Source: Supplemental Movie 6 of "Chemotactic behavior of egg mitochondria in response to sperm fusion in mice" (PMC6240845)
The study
The authors image living mouse eggs, ovulated at metaphase II, with fluorescent dyes to examine how intracellular calcium, mitochondrial activity and mitochondrial position relate to one another around fertilization.

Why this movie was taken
To test sperm material without sperm fusion. A zona-intact egg was injected with mouse sperm extract, the supernatant of sonicated and centrifuged sperm, lacking nuclei (1-5% of egg volume). The paper says the injection site was in the left region of the egg. Green is most likely Oregon Green 488 BAPTA-1 (brighter when calcium rises) and red MitoTracker Red CMXRos (mitochondria, membrane potential-dependent), as in the companion movies. The paper marks egg nuclei in the matching figure, but does not say what the small white signal here is; it may be DAPI-stained DNA. Single panel, reconstructed from confocal Z-stacks. The clock (h:min:s) runs from 0:05:00 to 5:35:26, probably counted from injection; frames appear about 5 min apart. No scale bar in the frames.

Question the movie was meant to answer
After sperm extract is injected, what happens over time to the calcium signal and to the brightness and distribution of the mitochondria?

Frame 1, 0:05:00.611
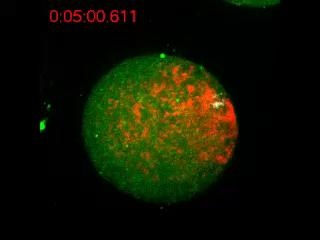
This is a mouse egg arrested at metaphase II, held there by high CDK1 activity until calcium releases it. At fertilization, sperm normally deliver PLCζ, which generates IP3 and opens receptors on the endoplasmic reticulum, causing repeated calcium rises. In other work, mitochondria take up some of this calcium and raise ATP production, which fuels the pumps that refill the stores. Here soluble sperm factors are injected without sperm fusion or a sperm nucleus, testing whether they alone can change calcium and the mitochondria.

The egg is already polarized. Mitochondria form clumps through the cytoplasm and are densest beneath one stretch of cortex, beside a compact white signal that is probably the egg's metaphase chromosomes. Much of the opposite cortex, on the reported injection side, has little MitoTracker signal. The bright side could hold more mitochondria, more strongly polarized ones, or both, since this dye's loading depends on membrane potential. The calcium indicator is spread evenly through the cytoplasm, with no obvious wave or local rise at the injection side; one frame cannot say whether its level is high or low.

If the clock counts from injection, this is not a resting baseline, and an early calcium rise may already have passed. Mouse calcium spikes typically last only minutes, so sampling every five minutes can miss them.

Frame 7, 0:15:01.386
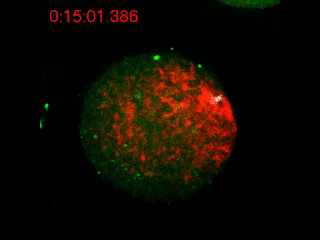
The egg's cytosolic calcium is probably falling from an elevated level. The indicator dims throughout the cytoplasm, by about a fifth at 10 minutes and by more than half at 15, with no front crossing from the injection side. The neighbouring egg does not dim, which argues against a purely optical cause, though bleaching or dye loss in this egg could contribute. The 5-minute signal was therefore high relative to what follows, perhaps the tail of an injection-triggered rise being cleared by calcium pumps.

Mitochondria barely respond to this fall. Their clumps stand out more clearly as the overlapping calcium signal fades, but the MitoTracker signal itself stays within about 5 percent over the whole egg, with only a slight gain in the brightest clumps. So the calcium change is not matched by a visible burst or loss of membrane potential, although a partly retained dye could hide a small one. Mitochondria stay concentrated beside the presumed chromosomes, with only local rearrangement of clumps. The white signal remains compact near the cortex, with no visible sign of meiotic exit.

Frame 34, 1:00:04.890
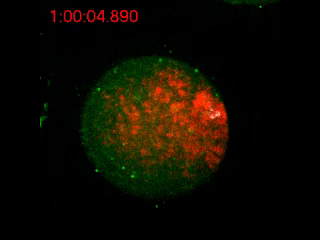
The egg fires a calcium transient without any sperm fusion: indicator signal about doubles through the whole cytoplasm at 20 minutes and is low again by 25. The neighbouring egg does not brighten with it, so this is probably IP3-driven release in the injected egg, followed by pumping back into stores. This recovery also weakens bleaching or dye loss as the reason for the earlier dimming. The rise is proportionally the same on the injection side, in the centre and beside the chromosomes, and no wave is resolved. No other transient is sampled to 60 minutes, and the indicator creeps up only slightly.

Mitochondria do not respond visibly to the transient, and MitoTracker signal is unchanged at 20 minutes. Afterwards their clumps soften gradually and the whole-egg signal falls by under a tenth, yet they stay concentrated around the presumed chromosomes, so polarity persists.

The white signal loosens and shifts slightly inward. At 55 minutes it lies in separate patches, then by 60 in a patchy, elongated group nearer the cortex. Chromosome separation or spindle rotation could do this, as could a change in focus; no polar body is visible.

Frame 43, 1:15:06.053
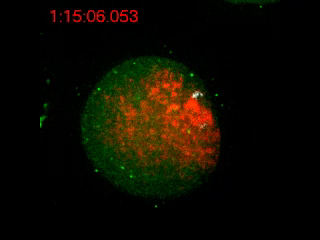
The egg now appears to leave metaphase II arrest without any sperm fusion. The single white group seen at 60 minutes is two by 65 minutes, at opposite ends of the densest mitochondrial cluster, and their spacing grows from about 19 to 23 percent of the egg's diameter by 75. If the signal is DNA, this is sister chromatids separating in anaphase II, which favours separation over a focus change as the cause of the earlier loosening. In other work, calcium acting through CaMKII triggers Emi2 destruction, freeing APC/C to remove cyclin B and securin so that separase can cut cohesin.

The two sets lie almost parallel to the cortex, so the spindle has not rotated. The nearby egg surface flattens, and a mitochondria-poor rim lies outside the brighter set, perhaps early cortical remodelling; no polar body has formed.

Mitochondria stay concentrated between the sets, probably around the spindle, while interior clumps fade slightly. No transient accompanies the separation in any sample, though one could fall between samples. The calcium indicator's resting level has crept up by about a quarter since 25 minutes, perhaps a slow basal rise.

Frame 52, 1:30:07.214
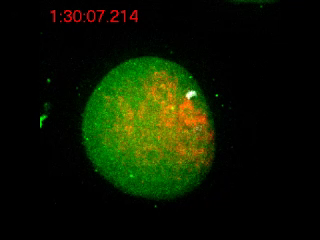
The egg fires another calcium transient, so the injected factors still act more than an hour in and after the presumed chromosomes have separated. The indicator rises slowly from 1:15 to 1:25, then nearly doubles throughout the cytoplasm by 1:30 while the neighbouring egg does not brighten. IP3-driven release is again likely. The rise is proportionally similar in the mitochondria-poor injection-side cytoplasm and among the mitochondria, and no wave is resolved. True spike frequency remains unknown at this sampling.

Mitochondria show no matching drop. They look paler under the brighter calcium signal, but MitoTracker itself changes by only 1 to 2 percent across most of the cytoplasm. The dense cluster between the chromosome sets weakens slightly, continuing a decline that began before the transient, probably as it loosens. The transient therefore gives no evidence that mitochondria depolarize.

The brighter white set becomes a compact mass while its partner fades, and they drift only slightly farther apart. If DNA, this fits late anaphase or telophase, though focus could explain the change in brightness; the spindle is still roughly parallel to the cortex. The surface above it flattens further, probably through actomyosin contraction, but no polar body has formed.

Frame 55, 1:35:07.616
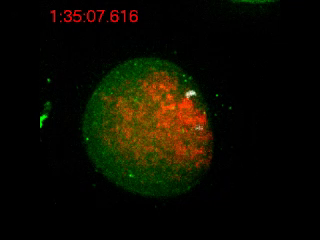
The egg clears its 1:30 calcium transient within one five-minute sample. The indicator falls throughout the cytoplasm to about its 1:25 level, including the injection side, while the neighbouring egg's visible edge brightens slightly, so general dimming is unlikely. SERCA and plasma-membrane pumps are probably returning calcium to the stores and out of the cell.

As calcium falls, the mitochondria do not change in step. Their clumps look more vivid once the overlapping calcium signal has gone, but MitoTracker in the interior is within about 2 percent of its values at 1:25 and 1:30. The dense cluster between the chromosome sets keeps weakening, from its 1:10 maximum, so it does not recover with calcium. That slow trend suggests mitochondria spreading away from the ageing spindle more than a change in potential, although this partly retained dye could miss brief or small changes.

The fainter presumed chromosome set is clearer again, so its fading was probably a focus effect. Both sets still flank the cluster with little further separation, and the flattened cortex has not yet formed a polar body.

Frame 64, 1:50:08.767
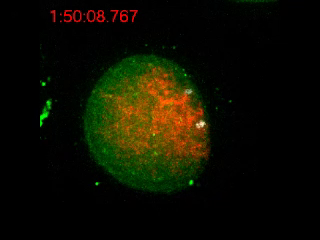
The egg has probably finished pulling its chromosomes apart and is loosening the mitochondrial cluster between them. The two presumed sets stay about equally far apart throughout, roughly a quarter of the egg's diameter, so anaphase movement has stalled or ended. The cluster, still dense at 1:35, opens into a looser network by 1:45 and 1:50. MitoTracker falls between the sets while the egg's interior as a whole brightens slightly, so mitochondria are probably being released inward as spindle microtubules reorganize, rather than losing potential throughout. The wider asymmetry weakens but persists, with the injection-side cortex still mitochondria-poor.

The sets swap brightness at 1:50. Spindle rotation could do this, but debris changes too, so a focus shift is likelier. That weakens my 1:30 inference that the brighter set was entering telophase. The loosening starts before that shift. No polar body is visible.

The calcium indicator climbs steadily after the transient, by about a fifth from 1:35 to 1:50, while the neighbour's edge dims. This is far short of the 1:30 transient and continues the slow rise of the resting level, perhaps as stores refill and leak, though the egg's narrowing profile could also concentrate the dye in view.

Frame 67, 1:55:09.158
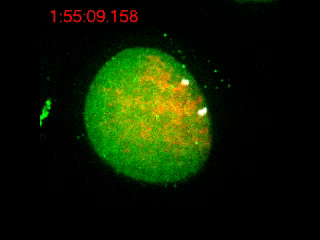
The egg fires another observed calcium transient, 25 minutes after the last, so the injected extract is driving repeated release. The indicator doubles throughout the cytoplasm, in similar proportion on the mitochondria-poor injection side and among the mitochondria, while neighbouring material does not brighten. The climb from 1:35 to 1:50 may include a pre-spike rise, with calcium leaking from refilled stores until IP3 receptors fire together.

Mitochondria again show no loss of signal. MitoTracker in the interior is 2 to 5 percent higher than at 1:50 despite the doubled calcium signal over it. With two transients now compared directly, brief depolarization large enough for this dye to report is unlikely at these samples. The cluster between the chromosome sets continues its slow decline, and the mitochondria still keep their asymmetry.

Both presumed chromosome sets brighten and are no farther apart, consistent with completed anaphase movement. The cortex over them straightens and the whole egg shifts while its neighbours stay put, perhaps from actomyosin contraction or simple rolling, which could also change focus. No polar body is visible.

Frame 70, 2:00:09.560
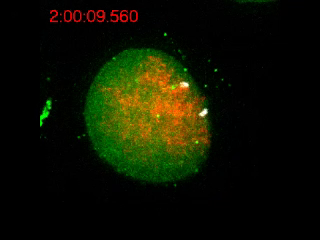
The egg largely clears its 1:55 transient within one sample. The calcium indicator falls throughout the cytoplasm, including the mitochondria-poor injection side, while neighbouring material stays equally bright. SERCA and plasma-membrane pumps probably drive this fall, but it stops about a third above the 1:50 level, so recovery is incomplete or the resting level has stepped up.

Mitochondria do not change as calcium falls. MitoTracker stays within about 2 percent of its 1:55 value in the interior and in the brightest clumps, which keep nearly the same places. Any potential change linked to this transient is therefore too small or brief for this dye and sampling. More slowly, the cluster between the chromosome sets keeps dispersing while the interior holds its signal.

The presumed chromosome sets keep their spacing, but their axis has begun to tilt, by about 15 to 20 degrees since 1:40, as if the spindle is starting to rotate. The cortex between them now looks slightly indented, perhaps from actomyosin contraction starting a furrow, but no polar body has separated.

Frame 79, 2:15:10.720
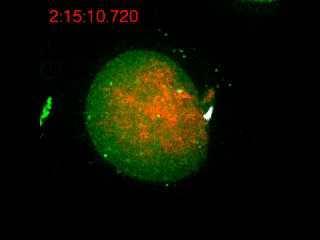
The egg is now extruding what is probably its second polar body, without any sperm fusion. A small MitoTracker-positive bump appears beside the outer presumed chromosome set at 2:05. By 2:15 it is a distinct lobe, with a deep notch between it and the egg and the outer set along its side. RhoA-driven actomyosin probably pinches the cortex here, so the slight indentation at 2:00 was likely the start of this furrow. Whether the lobe has sealed off is not visible.

The outer set moves outward while its partner shifts inward and dims, turning their axis by a further 20 degrees or so from parallel to the cortex. In other mouse eggs, furrow ingression pushes the central spindle inward while both chromatid sets are drawn to the cortex, and this unstable balance rotates the spindle (PMC8448345); tilt and furrow advancing together fit that. The inner set's fading may be partly focus.

Only a few mitochondria enter the lobe. Most stay in the egg, and their densest signal now lies deeper, as expected if the polar body is to be small. Calcium settles slightly but levels off, still well above its level before the 1:55 transient, with no new transient sampled.

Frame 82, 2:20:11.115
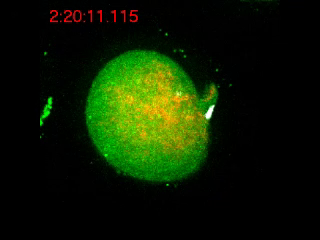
The egg fires a fourth observed calcium transient while it is still forming the presumed polar body, so meiotic exit has not shut off the release machinery. The indicator brightens by about three quarters throughout the cytoplasm, in similar proportion on the mitochondria-poor injection side and among the mitochondria, while the neighbouring egg's visible edges do not brighten. The last three sampled transients are 25 minutes apart, which suggests regular store refilling and IP3 receptor recovery, though spikes between samples may be missed.

The lobe extends further and its indicator signal rises in the same proportion as the egg's, which hints that its cytoplasm is still connected to the egg. More lobe entering the imaged volume could look similar. The outer presumed chromosome set elongates along the lobe's base, and the faint inner set stays in the egg.

Mitochondria look washed out under the bright calcium signal, but MitoTracker in the egg itself is within 2 percent of its 2:15 value and keeps its distribution. As with the earlier transients, no depolarization is detected.

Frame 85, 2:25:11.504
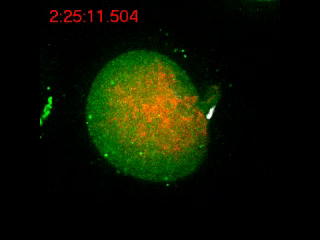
The egg clears most of its fourth transient within one sample. The indicator drops throughout the cytoplasm, including the mitochondria-poor injection side, while neighbouring material stays about as bright, so pumping by SERCA and the plasma membrane remains the likely cause. It settles above the 2:15 level, so the resting signal is again somewhat higher after a transient than before it.

Mitochondria do not recover as calcium falls, because they had not measurably dimmed: MitoTracker in the egg stays within 1 percent of its 2:20 value, in clumps that keep nearly the same places. The clumps only look stronger with less calcium signal over them. Across all four sampled transients, calcium release is therefore not matched by a MitoTracker change this dye can report.

The presumed polar body dims in both signals. Its indicator falls roughly in step with the egg's, as expected if their cytoplasm is still continuous, whereas its MitoTracker signal drops by more than half, which suggests that its mitochondria are shifting out of the imaged volume. The outer presumed chromosome set holds its place at the lobe's base, while the inner one nearly fades from view, perhaps through focus or decondensation.

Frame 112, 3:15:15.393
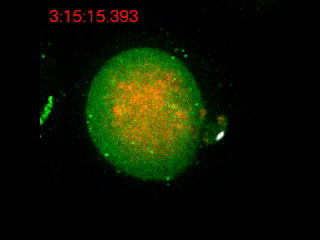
The egg has probably completed its second meiotic division. The lobe rounds into a small polar body carrying the outer presumed chromosome set and a few MitoTracker-positive clumps, although abscission cannot be seen. Between 2:30 and 2:50 it swings around the egg surface and its chromosomes turn outward, while the notch beside it smooths as cortical contraction presumably relaxes. The clumps' return supports the lobe having shifted out of the imaged volume at 2:25.

The inner set reappears, becomes a compact spot at 2:50, then turns faint and diffuse. Chromatin decondensing toward a female pronucleus could do this, as could focus; no nuclear outline is visible.

Mitochondria complete a gradual move from coarse cortical clumps to a fine, central distribution, begun as the spindle cluster loosened. They withdraw from the cortex near the polar body, and the early asymmetry is nearly gone. Spindle disassembly and microtubule reorganization may drive this.

No transient is sampled. A spike on the 25-minute rhythm near 2:45 would be missed, because the movie has no frame there, but none appears at 3:10. Instead the indicator climbs slowly to a plateau about three times its 0:15 level by 3:15. That may be a raised basal calcium, though a smaller imaged profile could also concentrate the dye.

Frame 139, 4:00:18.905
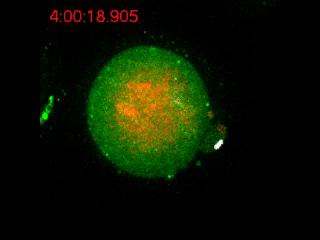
The egg is probably building a female pronucleus. Its retained chromosome set, barely detectable at first, becomes a broad, speckled patch beneath the polar body side by 3:45 to 4:00, while the polar body's set stays compact and bright. That contrast makes decondensation likelier than focus alone. In other work, falling CDK1 and then MAPK activity lets the nuclear envelope reform. MitoTracker is somewhat weaker at the patch, as expected if a nucleus excludes mitochondria, but no outline is resolved.

Mitochondria gather further toward the centre, leaving a wider mitochondria-poor rim. The early bias toward the chromosome side has disappeared: the two halves of the egg are now about equal, and the brightest clumps lie slightly on the far side of the patch from the polar body. Microtubule-based transport or locally higher potential could do this.

The calcium indicator stays nearly level in every five-minute sample, on the raised plateau reached by 3:15. The 25-minute rhythm has therefore probably stopped or slowed, though a spike much shorter than five minutes could be missed. With no transients, a steady high signal could be raised basal calcium or more concentrated dye.

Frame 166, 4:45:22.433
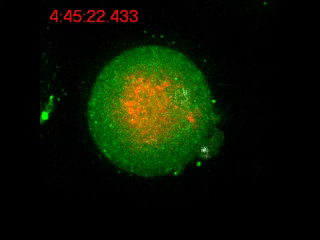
The egg's retained chromosomes are now probably enclosed in a growing female pronucleus. The faint patch becomes a rounder, speckled area by 4:20 and a broader ring-like one by 4:45, with MitoTracker reduced inside. A bright spot within it at 4:25 to 4:30 does not last, so recondensation is unlikely. Low CDK1 and MAPK activity probably allows nuclear import and chromatin decondensation, although the envelope itself is not resolved.

The polar body's compact chromosomes become a dim, speckled group between 4:25 and 4:30, then partly brighten again nearer the egg by 4:45. They may be decondensing late, but rotation or a focus shift could explain so abrupt a change.

Mitochondria draw further into the centre and widen the mitochondria-poor rim, while one small clump persists between the pronucleus and the polar body. The whole-egg MitoTracker signal falls by about an eighth, which may be slow dye loss or bleaching as much as lower potential.

Calcium stays level on its raised plateau in every five-minute sample, including 4:25. In other mouse eggs, oscillations stop near pronuclear formation, partly because PLCζ enters the nucleus; that fits here, although no transient has been sampled since well before this pronucleus appeared.

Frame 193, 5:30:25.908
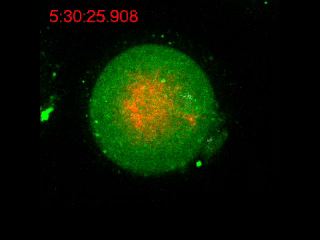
The activated egg has settled into an interphase-like state without calcium transients. The calcium indicator stays nearly level in every five-minute sample, so oscillations like the earlier ones have very probably ended, though a brief spike could still be missed. Its level is not low, however: it stays on the plateau at about three times the 0:15 signal.

The presumed female pronucleus holds its place and still excludes most MitoTracker signal. A brighter spot recurs within its speckled patch, clearest from 5:05 to 5:20, then dims. It may be condensed chromatin around a nucleolus precursor, as in other mouse pronuclei, moving through the focal volume; general recondensation is unlikely because the diffuse signal remains.

Mitochondria stay gathered centrally, slightly stronger on the side away from the polar body, and the small clump beside the pronucleus persists. The central mass goes on narrowing, and the whole-egg MitoTracker signal drops by about a sixth. This steady fade without calcium changes could be dye loss, bleaching or a slow fall in potential.

The polar body narrows against the egg, and its chromosomes shift, dim and re-brighten. Rotation or focus therefore explains these changes better than the late decondensation I suggested at 4:45.

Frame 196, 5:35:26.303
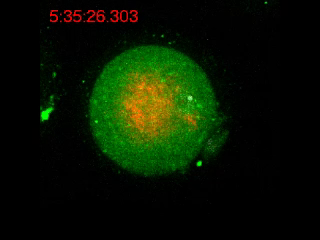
The activated egg stays in its interphase-like state to the end of the movie. The calcium indicator is level throughout the cytoplasm, still on its raised plateau, so no transient is sampled. Mitochondria stay gathered centrally, slightly stronger away from the polar body, and the small clump beside the presumed pronucleus persists; the slight softening of their brightest clumps continues the slow fade.

In the presumed pronucleus, a compact round spot returns while the speckled signal around it remains and MitoTracker stays largely excluded. This supports a lasting dense chromatin domain, probably around a nucleolus precursor, moving in and out of focus. The polar body's chromosomes stay dim and speckled.

Overall, soluble sperm material was followed by repeated calcium transients, a rising indicator baseline, mitochondrial gathering at the centre and probable meiotic completion, all without sperm fusion. The sampled transients brought no matching MitoTracker change, while redistribution ran slowly across and beyond them, so mitochondrial position changed far more clearly than brightness during calcium release. Without a buffer-injected control here, the movie alone cannot exclude a contribution from the injection itself.

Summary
The egg begins arrested at metaphase II, with mitochondria densest beside its presumed chromosomes. After sperm-extract injection, its calcium indicator more than halves by 0:15. Calcium transients are sampled at 0:20, 1:30, 1:55 and 2:20, probably through PLCζ-generated IP3 opening ER channels, with pumps then lowering calcium within about five minutes. Between and after them the indicator's resting level climbs, reaching about three times its 0:15 value by 3:00, then stays level. In other mouse eggs, calcium activates CaMKII and APC/C, ending the arrest. Consistent with this, one presumed chromosome set becomes two by 1:05, and the egg extrudes a probable second polar body from 2:05, rounded off by 3:15. MitoTracker does not dip or rise measurably with any sampled transient. Instead mitochondria disperse from the spindle region from about 1:10 and gather centrally through the rest of the movie, while a probable female pronucleus appears by 3:45 to 4:45. The egg ends interphase-like at 5:35.

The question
The movie answers this partly. The egg fires repeated calcium transients without sperm fusion (0:20, 1:30, 1:55, 2:20), the last three 25 minutes apart. None appears afterwards in any five-minute sample, but 2:45, the next expected time, has no frame. Whether the rising plateau is basal calcium is unsure, because the egg's imaged profile also narrows by about a sixth and could concentrate the dye. MitoTracker stays within a few percent across each transient; it looks paler only under the brighter calcium signal. Over hours its whole-egg signal halves, which could be dye loss or bleaching. The clear mitochondrial response is redistribution: from clumps biased about twofold toward the chromosome side (0:05 to 1:20), through a central mass with little bias (3:10), to a narrow central mass with a wide mitochondria-poor rim (5:35). A companion egg of this study, whose treatment is not stated here, keeps one chromosome mass for eight hours with no transient; its MitoTracker also fades, so fading alone is not a sign of activation. There is no pre-injection baseline or identified buffer control, so cause remains unproven.

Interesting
1. The presumed chromosomes separate by 1:05 but lie nearly parallel to the cortex until about 1:50; then their axis tilts by about 40 degrees, from 1:40 to 2:15, as the cortex indents and the polar body bulges. In other mouse eggs, furrow ingression and cortical attraction together rotate the spindle (PMC8448345), so late furrowing may set the delay. Confidence is moderate, because focus shifts blur the axis. Test: image labelled tubulin, actin and DNA, and inhibit RhoA or Arp2/3.

2. Mitochondria largely stay out of the polar body, and their early bias toward its side disappears, ending slightly opposite. The move begins before the 1:30 transient and continues long after the last one, so it tracks cell-cycle exit better than individual spikes. I am confident of the pattern, less so of the mechanism. Test: use a potential-independent matrix reporter, with nocodazole or dynein inhibition, and clamp calcium after chromosome separation.

3. The last sampled transient (2:20) precedes the visible pronucleus by over an hour, while the indicator stays high. Oscillations may stop before PLCζ can enter a nucleus, perhaps through IP3-receptor loss or extract depletion. Confidence is low, because spikes between samples could be missed. Test: image a ratiometric calcium dye every few seconds with tagged PLCζ and a nuclear-import reporter, then reinject extract.

